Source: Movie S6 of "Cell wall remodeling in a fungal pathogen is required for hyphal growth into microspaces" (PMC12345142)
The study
The authors grow the plant pathogen Fusarium oxysporum in a PDMS microfluidic device and compare the wild type with isogenic gene deletion mutants for how their hyphae behave at very narrow channels. Measured channel width is 1.4 ± 0.2 µm; average hyphal width is 4.3 ± 0.4 µm. The space before and after each channel is designed to be 4 µm high.

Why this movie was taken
It shows one mutant of the panel, gas1Δ (label "gas1D"), which lacks the β-1,3-glucanosyltransferase Gas1, an enzyme of cell wall biosynthesis and remodeling. Images are label-free transmitted light in grey, with no fluorescent marker. Three parallel units are stacked in view; in each, a wider space on the left tapers to a narrow channel that opens into a wider space on the right. Microconidia are loaded in front of the channels and potato dextrose broth is pumped through at 25°C. One frame every 20 min for 28 h (clock in h:min, 00:00 to 28:00). Scale bar 20 µm.

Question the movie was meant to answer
How do gas1Δ hyphae grow and what shape do they take in a device with channels narrower than a hypha?

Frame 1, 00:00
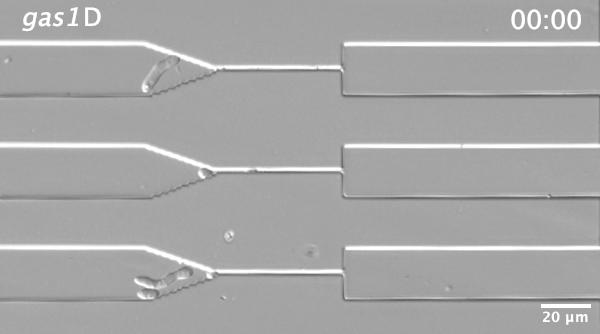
The system is a filamentous fungus about to build itself by tip growth. A *Fusarium oxysporum* microconidium normally takes up water and nutrients, swells, and pushes out a germ tube. Turgor drives this extension, while vesicles deliver membrane and wall-building enzymes to a soft apex, and the wall behind the tip stiffens as its glucans are elongated and cross-linked. Gas1 belongs to that remodeling step: enzymes of this family lengthen β-1,3-glucan, and fission yeast without Gas1 needs osmotic support and shows slow growth and shape defects (PMC10951720). The experiment asks whether a hypha without Gas1 can hold a polarized tube, and whether it can narrow its tip to about a third of its usual width to enter a 1.4 µm channel.

The fungus is at the start of growth, with one or a few cells in each taper. The middle unit has a single small rounded cell right at the mouth, while the upper and lower units hold elongated cells that may be swollen spores lying end to end or early germlings; a single frame cannot separate these. No hypha has entered a channel. Small specks already sit inside the upper and middle channels and at the lower mouth, so they must not be read later as growing tips.

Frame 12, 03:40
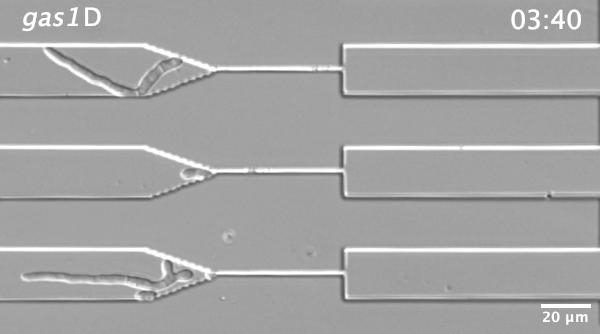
The gas1Δ germlings have established polarized tip growth, so losing Gas1 has not abolished the hypha's ability to build a tube. The elongated cells in the upper and lower units were germlings or became so: cross-walls are visible in the upper one, and each extends from one end as a slightly wavy tube of roughly 4 µm, close to the usual hyphal width. The lower tip accelerates from about 4 to 20 µm/h, probably as more hyphal length supplies vesicles to the apex. The upper tip meets the side wall, bends along it by 01:20, then crosses at about 15 µm/h to the opposite wall.

The lower germling also sets up a new growth site, with a short lobe rising in the taper from about 02:40; a second rounded lobe faces the channel. The middle conidium germinates late and slowly, away from the mouth. Both long hyphae grow away from the channels. That may simply reflect where their apices emerged, so entry remains untested.

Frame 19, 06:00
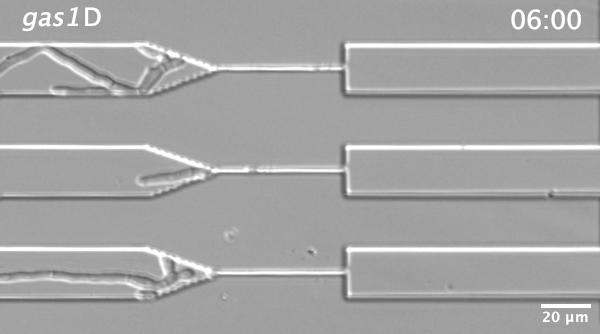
The gas1Δ colony is now branching, building new apices from hyphal wall that had already set. In the upper unit, a bud appears near a cross-wall behind the bend at about 04:20, then runs along the side wall as a tube at about 13 µm/h, reaching nearly 20 µm/h by 06:00. Branching needs local wall loosening and redirected vesicle delivery, so both still work without Gas1, perhaps through related transglycosylases. A second branch from the original cells meets the taper wall and turns along it, away from the channel.

The leading upper tip is deflected by the opposite wall, leaves it again and exits the view by 04:40. The lower leader has also left, while that germling's lobes in the taper barely lengthen, probably because walls block them. The middle germling, nearly stalled until 04:20, reaches about 10 µm/h, extending away from the mouth.

No hypha has visibly entered a channel. The active tips point away, so this is not yet failure to penetrate.

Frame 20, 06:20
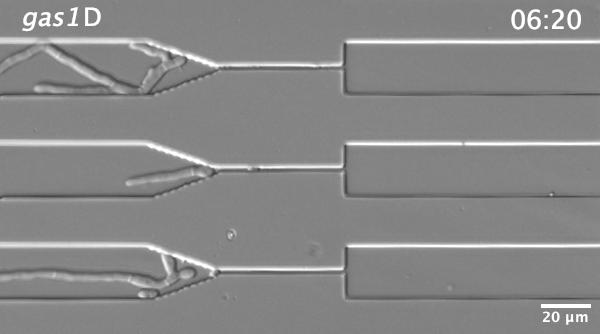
The gas1Δ colony keeps investing its growth in apices that have free space ahead. The branch along the side wall in the upper unit gains about 6-7 µm in 20 min, so it holds its rate near 20 µm/h. The middle germling adds about 4-5 µm, roughly 13 µm/h, and is probably still accelerating as its longer tube supplies more vesicles. Both stay tubular, with no ballooning at the tip, so their walls withstand turgor without Gas1. Refocusing makes the hyphae look thinner, so this is not evidence of narrowing.

In the lower unit, the older hypha is divided by cross-walls about 30 µm apart, already present at 06:00, and hardly changes shape, as expected for set wall behind a distant apex. Of its supposed lobes, the oval body by the lower wall now looks like a possible separate conidium; its attachment is unresolved. The rounded lobe facing the channel stays short of the mouth, so entry remains untested.

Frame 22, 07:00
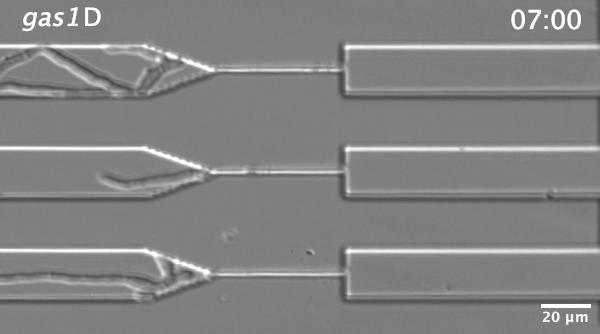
The gas1Δ hyphae are extending faster and can still steer their tips. The middle germling's apex speeds up from roughly 14 to 19 µm/h and, from about 06:40, curves toward the opposite side of the chamber. It bends in open space, clear of both side walls, so this turn was not forced by a side wall. In filamentous fungi such turns usually follow a shift of the Spitzenkörper, the vesicle cluster feeding the apex, so delivery has probably become off-center here; contact with the floor or ceiling could also contribute.

In the upper unit, the branch along the lower side wall advances about 9 µm by 06:40, near 28 µm/h, then leaves the view. The branch from the original cells has rounded the taper corner and follows the upper side wall at about 16 µm/h, guided away from the channel. The lower germling's rounded lobe scarcely advances, and no hypha visibly enters a channel. Defocus at 07:00 thickens the outlines, so this is not swelling.

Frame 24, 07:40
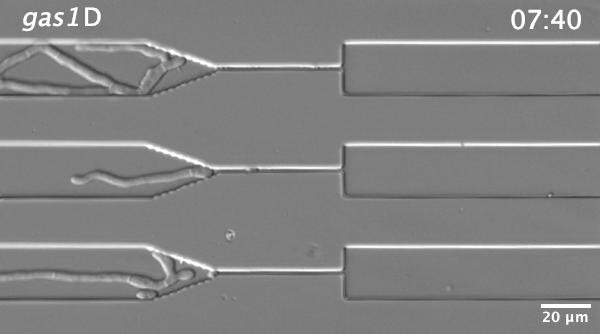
The gas1Δ hyphae keep polarity at the apex, but the middle one's growth axis wanders. Its tip turns toward the opposite side wall until about 07:20, then swings back before touching it and heads up the chamber again, leaving a fixed S-shaped bend. The turn noted at 07:00 was therefore one half of a wave, probably from the vesicle supply drifting across the apex; without wild type here, it cannot be credited to Gas1 loss. Extension stays near 16-18 µm/h, so its acceleration has levelled off. A cross-wall near the original conidium is now clear, though defocus could have hidden it earlier.

In the upper unit, the branch along the side wall holds about 16 µm/h, still tubular. In the lower unit, the oval body now shows its own outline and a gap from the germling, supporting a separate, ungerminated conidium. The lobe facing the channel gains at most 1 µm, and no hypha has entered a channel.

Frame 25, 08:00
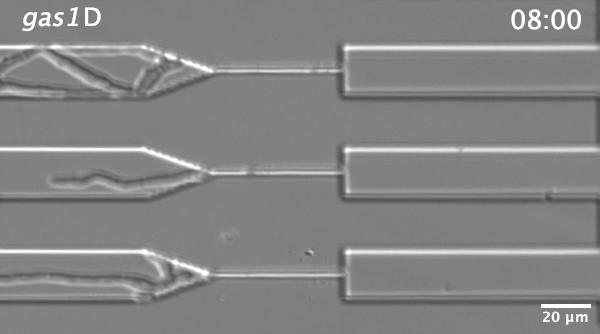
The gas1Δ hypha in the middle unit has straightened its course and sped up. Its apex adds about 8-9 µm of tube in 20 min, close to 25 µm/h even allowing for the blurred tip outline, so the levelling-off I noted at 07:40 was premature. The new segment runs nearly straight along the chamber, suggesting that vesicle delivery is again centered on the apex. The older S-bend keeps its position and shape, so extension remains confined to the tip and the wall behind it is stiff enough without Gas1 to hold its form against turgor. The faster rate probably reflects a longer tube feeding one apex, with no branch visible yet to compete for supply.

The lower germling's lobe facing the channel shows no measurable advance, and no hypha has visibly entered a channel. Strong defocus hides the upper branch's tip and rules out judging width or swelling here.

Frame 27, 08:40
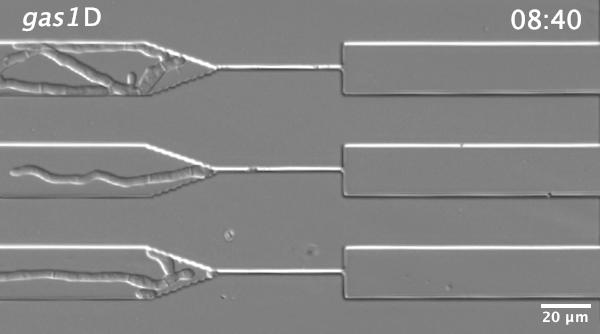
The gas1Δ colony is opening a new growth site while its middle hypha keeps extending with an oscillating axis. In the upper unit, a small lobe appears by 08:20 on the older hypha where it lies against the side wall near the original cells. By 08:40 it is a blunt bud about 5-6 µm long, pointing into open chamber; blur at 08:00 hides its exact onset. Local wall loosening and redirected vesicle delivery probably make this apex.

The middle hypha adds roughly 16 µm in 40 min, holding near 25 µm/h. Its tip turns toward the upper side wall by 08:20, then swings back without touching it, adding a second crest some 28 µm from the first. The straightening noted at 08:00 was therefore only a brief stretch of a recurrent wave, probably from repeated drift of the vesicle supply. Sharp focus shows the tube still near 4 µm wide, without ballooning.

The lower lobe facing the channel stays rounded and nearly still, and no channel is visibly entered.

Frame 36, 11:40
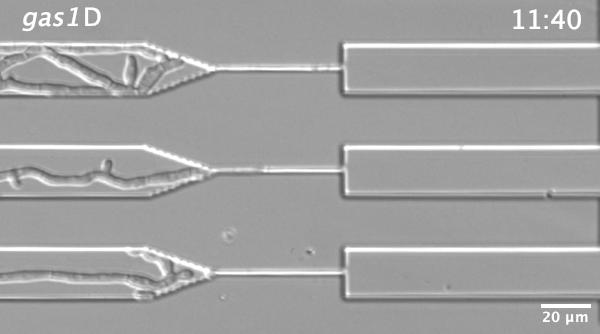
The gas1Δ fungus sends its first hypha into a channel. The original middle conidium, which sits against the mouth, pushes a second tip from its channel-facing end: it reaches the mouth at about 10:00, lies some 5 µm inside by 10:20 and 10 µm by 11:00, and then passes the speck lodged there, to about 20 µm by 11:40. The conidium thus germinates from both ends, and this tip needs no search for the mouth. Growth of only about 8 µm/h at first probably reflects the cost of narrowing the apex, or a young tip with little supply. Focus shifts do not explain a front that advances steadily.

On the entry side, that germling's older leader has left the view by 09:20, and the hypha then branches behind it. A bud breaks the set wall at the outer side of a bend by 10:40 and is about 5 µm long by 11:40, and a second emerges on the opposite flank by 11:20. The longer hypha probably now supplies more vesicles than one tip can use.

The lower germling's lobe by the taper wall rounds the corner at about 11:20 and begins to follow the side wall, supporting the idea that walls had held it back. The upper unit's bud lengthens slowly and is plump with a narrow base, either a slow branch or a conidium-forming cell.

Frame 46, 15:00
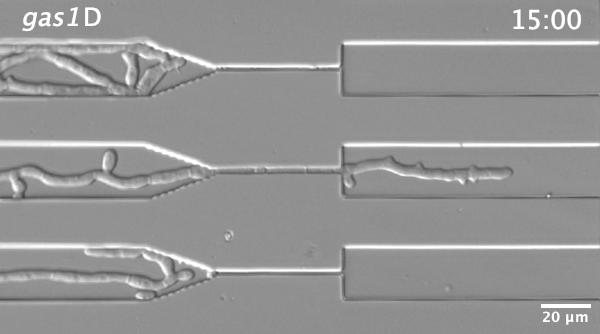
The gas1Δ hypha in the middle unit has passed through the channel and regained a tube of roughly normal width, so polarity survives squeezing to about a third of its diameter without Gas1. Its tip speeds up while still confined, from about 7 µm/h at 11:40-12:20 to about 27 µm/h over the last hour in the channel, and reaches the exit at about 13:20, some 3 h 20 min after meeting the mouth. In open space it runs at roughly 40 µm/h. Part of the acceleration therefore came before the walls stopped confining it, probably as supply to the apex grew. By 14:40 a cross-wall has formed about two-thirds of the way along the channel, so septation also works in the squeezed hypha.

The emerged hypha is not entirely regular. It starts a short side branch at the exit by 14:00, carries a knob at its first bend by 14:20, and by 15:00 has several small knobs behind the tip. These may be extra sites of wall growth or early branches, from unstable polarity or a weak wall. In the study's wild-type movie three emerged hyphae are wavy but smooth, so the knobs may be a mutant trait, though one hypha cannot show it.

On the entry side, one bud stops as an oval body on a narrow base, conidium-like, while the other swells and meets the side wall. The lower unit's wall-following branch averages only about 5 µm/h. The other two channels remain unentered.

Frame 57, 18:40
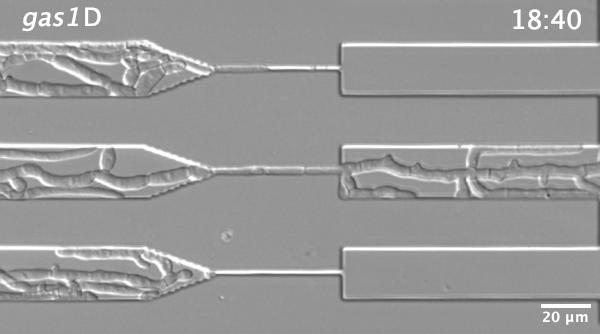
The gas1Δ fungus is now colonizing the space beyond the middle channel and has begun to pass a second one. The emerged leader runs on at about 36 µm/h and leaves view by 16:00. Three knobs in one cluster behind it lengthen from about 15:20: two meet one side wall, and the third crosses to the opposite wall by 16:40, then turns along it at about 30 µm/h before slowing after 18:00. Those knobs were therefore young branches, although others remain short, perhaps abandoned growth sites. The branch at the exit also reaches a wall and follows it.

In the upper unit, a hypha from the original cells grows along the taper wall to the mouth. By 18:00 its tip is already several micrometres inside the channel, by 18:20 about 15 µm and by 18:40 about 22 µm, so it slows from some 25-30 to about 20 µm/h. Entry is thus not a one-off.

On the entry side, tips now also grow toward the channels; in the middle unit two follow opposite walls at roughly 16-24 µm/h, guided into the taper. The conidium-like body there stays oval. In the lower unit, branches and arriving hyphae crowd together, while the older wall-following branch manages only about 3-4 µm/h and the channel stays unentered.

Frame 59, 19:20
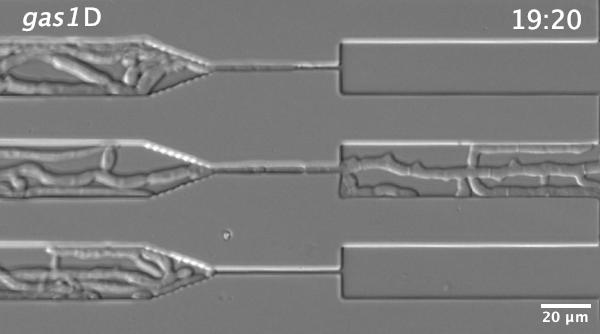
The gas1Δ fungus is now clearly inside the upper channel. The occupied stretch advances roughly 10 µm in 40 min, near 16 µm/h, with more than half the channel filled. This steady progress across focus changes supports a hypha rather than an optical effect. The tip is slower than on entry, and unevenly so, gaining less in the first 20 min than in the second; confinement may limit wall expansion or supply.

In the crowded lower unit, hyphae grow into each other. A short side bud extends about 4 µm by 19:00 and touches the end of the wall-following branch, while another short branch grows at about 20 µm/h until it meets the hyphae in the taper. *F. oxysporum* can fuse hyphae, but these could be simple contacts, as no shared cytoplasm is visible. A tube along the taper wall now approaches the mouth, yet that channel stays unentered.

In the middle unit, the hypha on the lower wall reaches the taper at 16-19 µm/h, as guidance predicts, while the opposite one meets the oval body. Beyond the channel, the long wall-guided branch has slowed to about 5 µm/h.

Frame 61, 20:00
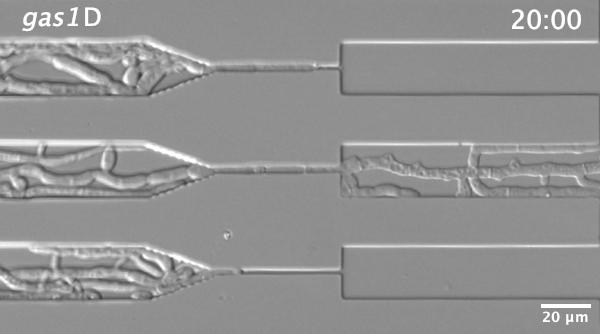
The gas1Δ fungus has now entered all three channels, so its capacity to narrow a hypha no longer rests on one lucky tip. The hypha approaching the lower mouth occupies about 11 µm of channel by 19:40, then gains only 1-2 µm by 20:00. The upper channel's tip advances about 9-10 µm by 19:40 and then stalls roughly 8-9 µm short of the exit, just where a small irregularity has sat in that channel from the start, so a local obstacle could be holding it. Growth inside is thus intermittent. Confinement may restrict vesicle delivery or wall expansion, but the shared pause could also reflect pressure or nutrient supply.

Beyond the middle channel, the cytoplasm of the older leader turns coarsely granular by 20:00, most clearly in the stretch with the first knobs, while its tube keeps its shape. This could be ageing or the start of stress in the distal compartments.

The wider hyphae on the entry side keep building apices. In the middle unit, a bud forms by 19:40 and reaches the side wall by 20:00, while its parent slips past the oval body at roughly 15 µm/h. In the lower unit, the wall-following branch speeds up to about 10 µm/h, away from the channel, and a second thin bridge joins neighbouring hyphae; fusion remains unproven.

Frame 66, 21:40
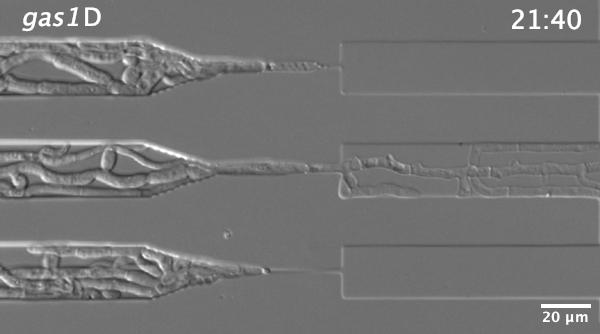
The gas1Δ hyphae beyond the middle channel lose their even cytoplasm: contents already granular at 20:00 condense into separate clumps by 20:40-21:00. Inside the middle channel, the compartment ahead of the cross-wall empties and looks shrunken, while the one behind bulges toward it. Over the same frames the chamber walls beyond all three channels lose and then reverse their optical contrast, even where no fungus is present, while the entry-side walls keep theirs. The medium there therefore probably became denser. Water loss into concentrated broth could collapse protoplasts in this way; PDMS does let water evaporate through it (PMC9599855), and hyphae plugging the channels may have cut the flow, but this is a guess.

The confined tips behave independently. The lower hypha holds still for about an hour, then gains 3 µm by 21:20 and 7 µm by 21:40, near 20 µm/h, while the upper tip creeps only 2-3 µm in 100 min. Local confinement or each tip's own supply fits better than one shared limit.

Behind the tips, hyphae in all three channels thicken by one to three micrometres, especially after 21:00, and a cross-wall becomes visible midway along the upper one by 21:20. Turgor may be stretching the elastic PDMS, or further hyphae may be wedging in alongside. On the entry side of the middle unit, the hypha passing the oval body follows the taper to near the mouth, and the recent bud curls against the side wall.

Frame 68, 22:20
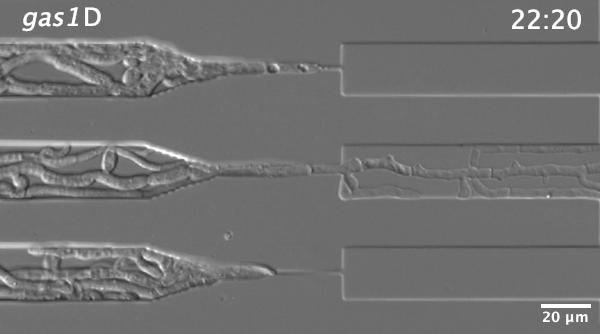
The gas1Δ fungus is now pressing outward inside the channels more than it advances along them. The lower front gains only about 2 µm in 40 min, near 3 µm/h, so the burst at 21:40 was not sustained. The narrow stretch behind it fills out into a smooth, blunt, bullet-like end several µm wide, well above the nominal channel width. The middle channel's thick stretch ends at the cross-wall laid down there by 14:40, which bows about 2 µm toward the shrunken compartment ahead; the full compartment behind is probably pushing against one that has lost turgor. Turgor probably also deforms the elastic PDMS, although a second hypha wedged behind the first could look like this, so Gas1 loss cannot be blamed.

In the upper channel, the compartment ahead of the cross-wall holds two distinct rounded bodies, which may be vacuoles or clumps of condensed protoplasm like those beyond the middle channel, and the front shows little clear advance. No hypha has emerged from the upper or lower channel.

The wider hyphae on the entry side barely change shape, consistent with set walls.

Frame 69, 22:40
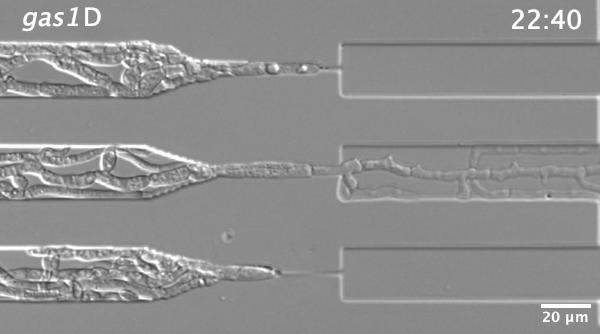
The gas1Δ fungus is close to a standstill in all three channels, although hyphae still fill them. The middle channel's thick stretch keeps its sharp step in place. In the upper channel the two rounded bodies hold their positions and spacing, and the front stays short of the exit. Material drifting with cytoplasmic flow would probably have shifted over 20 min, so these are more likely large vacuoles or small compartments held by the narrow walls. The lower front gains at most about 2 µm, within what refocusing could produce, and its blunt end does not clearly widen further. The outward pressing I described at 22:20 therefore has no new support here.

On the entry side, sharper focus shows granular, vacuole-like contents in many of the older hyphae, which fits compartments behind the growing front but does not date the change. The wall-following branch in the lower unit has stopped, perhaps because crowded hyphae are now limited by space or supply. Their tubes keep their shape, so their walls still resist turgor without Gas1.

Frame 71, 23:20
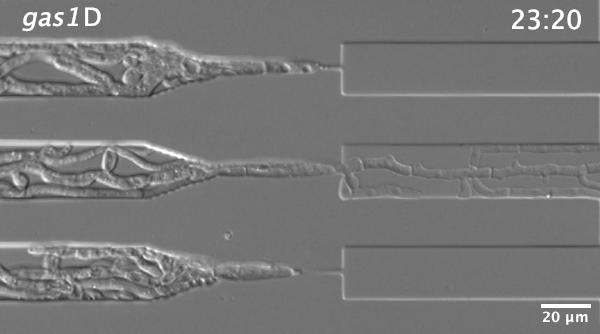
The gas1Δ fungus resumes advancing inside its channels, so the standstill I described at 22:40 was only a pause. The lower front gains about 4 µm by 23:00 and 4 µm more by 23:20, near 12 µm/h, with the stretch behind it still several µm wide. In the middle channel, a blunt front moves about 9 µm past the place of the old cross-wall, through the stretch that had looked shrunken, and nearly reaches the exit while filling the channel's width. A new tip growing into or beside the emptied compartment would do this, as would the full compartment breaking through its cross-wall; the frames do not separate these.

In the upper channel the rear rounded body shifts about 5 µm toward the exit and the front one about 1-2 µm, so they were not locked in place. Vacuoles or clumped protoplasm carried toward the tip would do this, and their closer spacing suggests crowding behind a front that barely advances.

No hypha has emerged from the upper or lower channel. The older hyphae on both sides keep their form.

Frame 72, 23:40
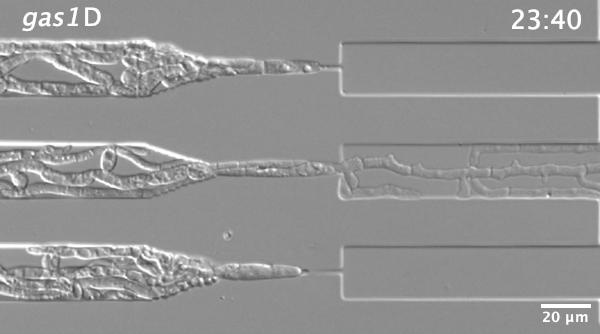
The gas1Δ fungus keeps growing in the lower channel while the other two confined hyphae scarcely move, so the channels again run at their own pace. The lower front gains about 3 µm in 20 min, near 9-10 µm/h, slower than the burst to 23:20 but without stopping. Its blunt, several-micrometre-wide end moves forward without clearly widening, with a small pointed feature just ahead. Turgor is probably opening the elastic channel as the front advances, although that point could be either a thin leading tip or the edge of deformed PDMS.

The middle channel's thick stretch pauses at the exit. In the upper channel the front and leading rounded body hold position. A sharp transverse line stays where the step was noted at 21:40, supporting a cross-wall.

On the entry side, sharper focus reveals vacuole-like contents in older hyphae and the oval body. These cells keep their shape, as expected of set walls, and no new hypha emerges.

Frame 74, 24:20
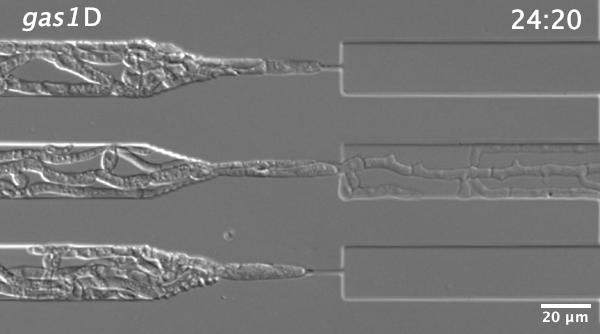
The gas1Δ hyphae are remodelling their contents and filling their channels more than they are lengthening. In the upper channel, the two rounded bodies ahead of the cross-wall give way to evenly granular cytoplasm by 24:20, while the front stays short of the exit. Vacuoles that fused, fragmented or moved would explain this, though refocusing may add to it; discrete swollen cells, which I allowed for earlier, now look less likely. The transverse line keeps its place, again supporting a cross-wall, and that compartment looks fuller up to its front, as if turgor were pressing on the elastic walls.

The lower front gains only about 2 µm in 40 min, near 3 µm/h, so its growth has slowed again. The middle channel's thick stretch moves perhaps 1-2 µm and now ends bluntly at the exit. Lengthwise lines within it favour hyphae lying side by side, but vacuole edges could look similar.

No new hypha emerges from any channel, and older hyphae on both sides keep their form.

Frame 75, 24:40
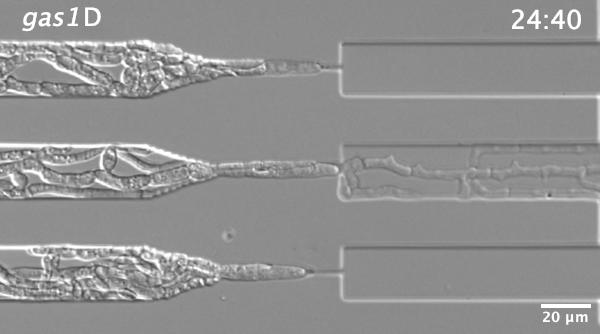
The gas1Δ fungus pauses in all three channels, with no lengthening measurable over these 20 min. The upper and lower fronts stay short of their exits, the middle channel's thick stretch still ends bluntly at its exit, and the transverse line in the upper channel keeps its place. Earlier pauses lasted an hour or more and then broke, so this one does not show that growth has ended. The lower stretch looks no wider, so there is no new sign of turgor forcing the channel further open.

The visible difference is inside older hyphae on the entry side, where rounded, vacuole-like bodies of varied size stand out more in both the upper and middle units. Vacuoles often enlarge in compartments behind the growing front, but a focus shift could reveal existing ones. The tubes, their cross-walls and the conidium-like oval body keep their form, so set walls still hold against turgor without Gas1.

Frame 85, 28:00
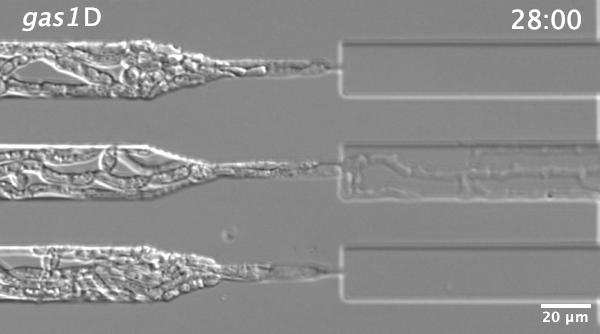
The gas1Δ fungus now sends a second hypha along an occupied channel, while the leading fronts barely advance. In the upper channel, a strand beside the older hypha passes the cross-wall by 25:20 and runs about 13 µm farther, close to the front, by 26:20. Its end moves steadily from frame to frame, so it is a growing tip rather than a change of contents. At least part of the widening is therefore hyphae lying side by side. Lengthwise lines in the middle channel suggest the same there, less surely.

The lower front creeps about 6 µm in all, near 2 µm/h, and ends some 5 µm short of the exit; the upper front gains 3 µm at most. Neither emerges by 28:00. Both end facing the chamber whose medium apparently became denser, so loss of water or turgor could slow them, besides confinement, wall properties and a crowded, vacuolated network.

Beyond the middle channel, no new tube appears and old hyphae keep their course. Overall, without Gas1 the fungus forms polarized, branching tubes and enters all three channels, but clearly colonizes only one far space. Its one full crossing, about 3 h 20 min, is no slower than the roughly 2-5 h of the three hyphae in the study's wild-type movie; the stalled tips and the knobbed form have no counterpart there.

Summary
The gas1Δ fungus grows by tip extension: turgor expands a soft apex, vesicles supply wall material, and the wall behind stiffens. Germlings formed roughly 4 µm tubes by 03:40, first growing away from the channels. New apices arose from older wall from about 04:20, and the middle hypha advanced along a wavy path at up to 25 µm/h (07:00–08:40).

The middle conidium then germinated from its other end straight into the channel, from about 10:00 (11:40). This tip sped up inside and reached the exit at about 13:20. It grew at about 40 µm/h in open space, regaining near-normal width and forming knobs, some of which became branches. Hyphae entered the upper channel by 18:00 and the lower by 19:40, once growth had crowded the tapers. There, advance was intermittent.

Between 20:00 and 21:00, cytoplasm beyond the middle channel condensed into clumps while the medium on that side apparently became denser (21:40). From then the occupied stretches became several micrometres wide. By 28:00 the upper and lower fronts were near their exits but had not emerged.

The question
The gas1Δ hyphae remain polarized, septate, branching tubes, and can enter channels about a third of their usual width (11:40, 18:40, 20:00). The movie answers the descriptive question clearly for the middle unit, where a hypha crossed and resumed tubular growth, with bends and lateral knobs (15:00). It answers partly for the others: both channels were entered, but neither was exited by 28:00. In the study's wild-type movie, three hyphae crossed in about 2–5 h and emerged smooth; earlier work in a similar device saw almost all *F. oxysporum* hyphae pass (PMC8092280). The one gas1Δ crossing, about 3 h 20 min, is not slower. The two stalled tips cannot simply be blamed on Gas1 loss, because the medium ahead of them apparently changed and the upper one stopped at an old irregularity. The sample is three units.

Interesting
1. The distal protoplasm clumps as chamber walls beyond the channels lose and reverse their optical contrast, while entry-side walls do not (20:00–21:40). Broth there may have become concentrated after hyphae plugged the channels. I am sure of both changes, unsure of the cause. A tracer dye, an osmotic-stress reporter and separate perfusion of the far side would test it.

2. Occupied stretches widen to several micrometres in channels nominally 1.4 µm wide (22:20), and in the upper one a second hypha runs beside the first (25:20–26:20). So company explains part of the widening, and turgor pressing on elastic PDMS may explain the rest. Membrane or wall dye with confocal sections, stiffer PDMS and altered osmolarity would separate these.

3. The emerged middle hypha carries several knobs, and a cluster of three became branches (15:00–18:40). The wild-type hyphae show none, so Gas1 may help keep growth at a single apex, but this is one hypha. A tagged polarity or vesicle marker, in wild type, gas1Δ and a complemented strain, with and without channels, would test it.

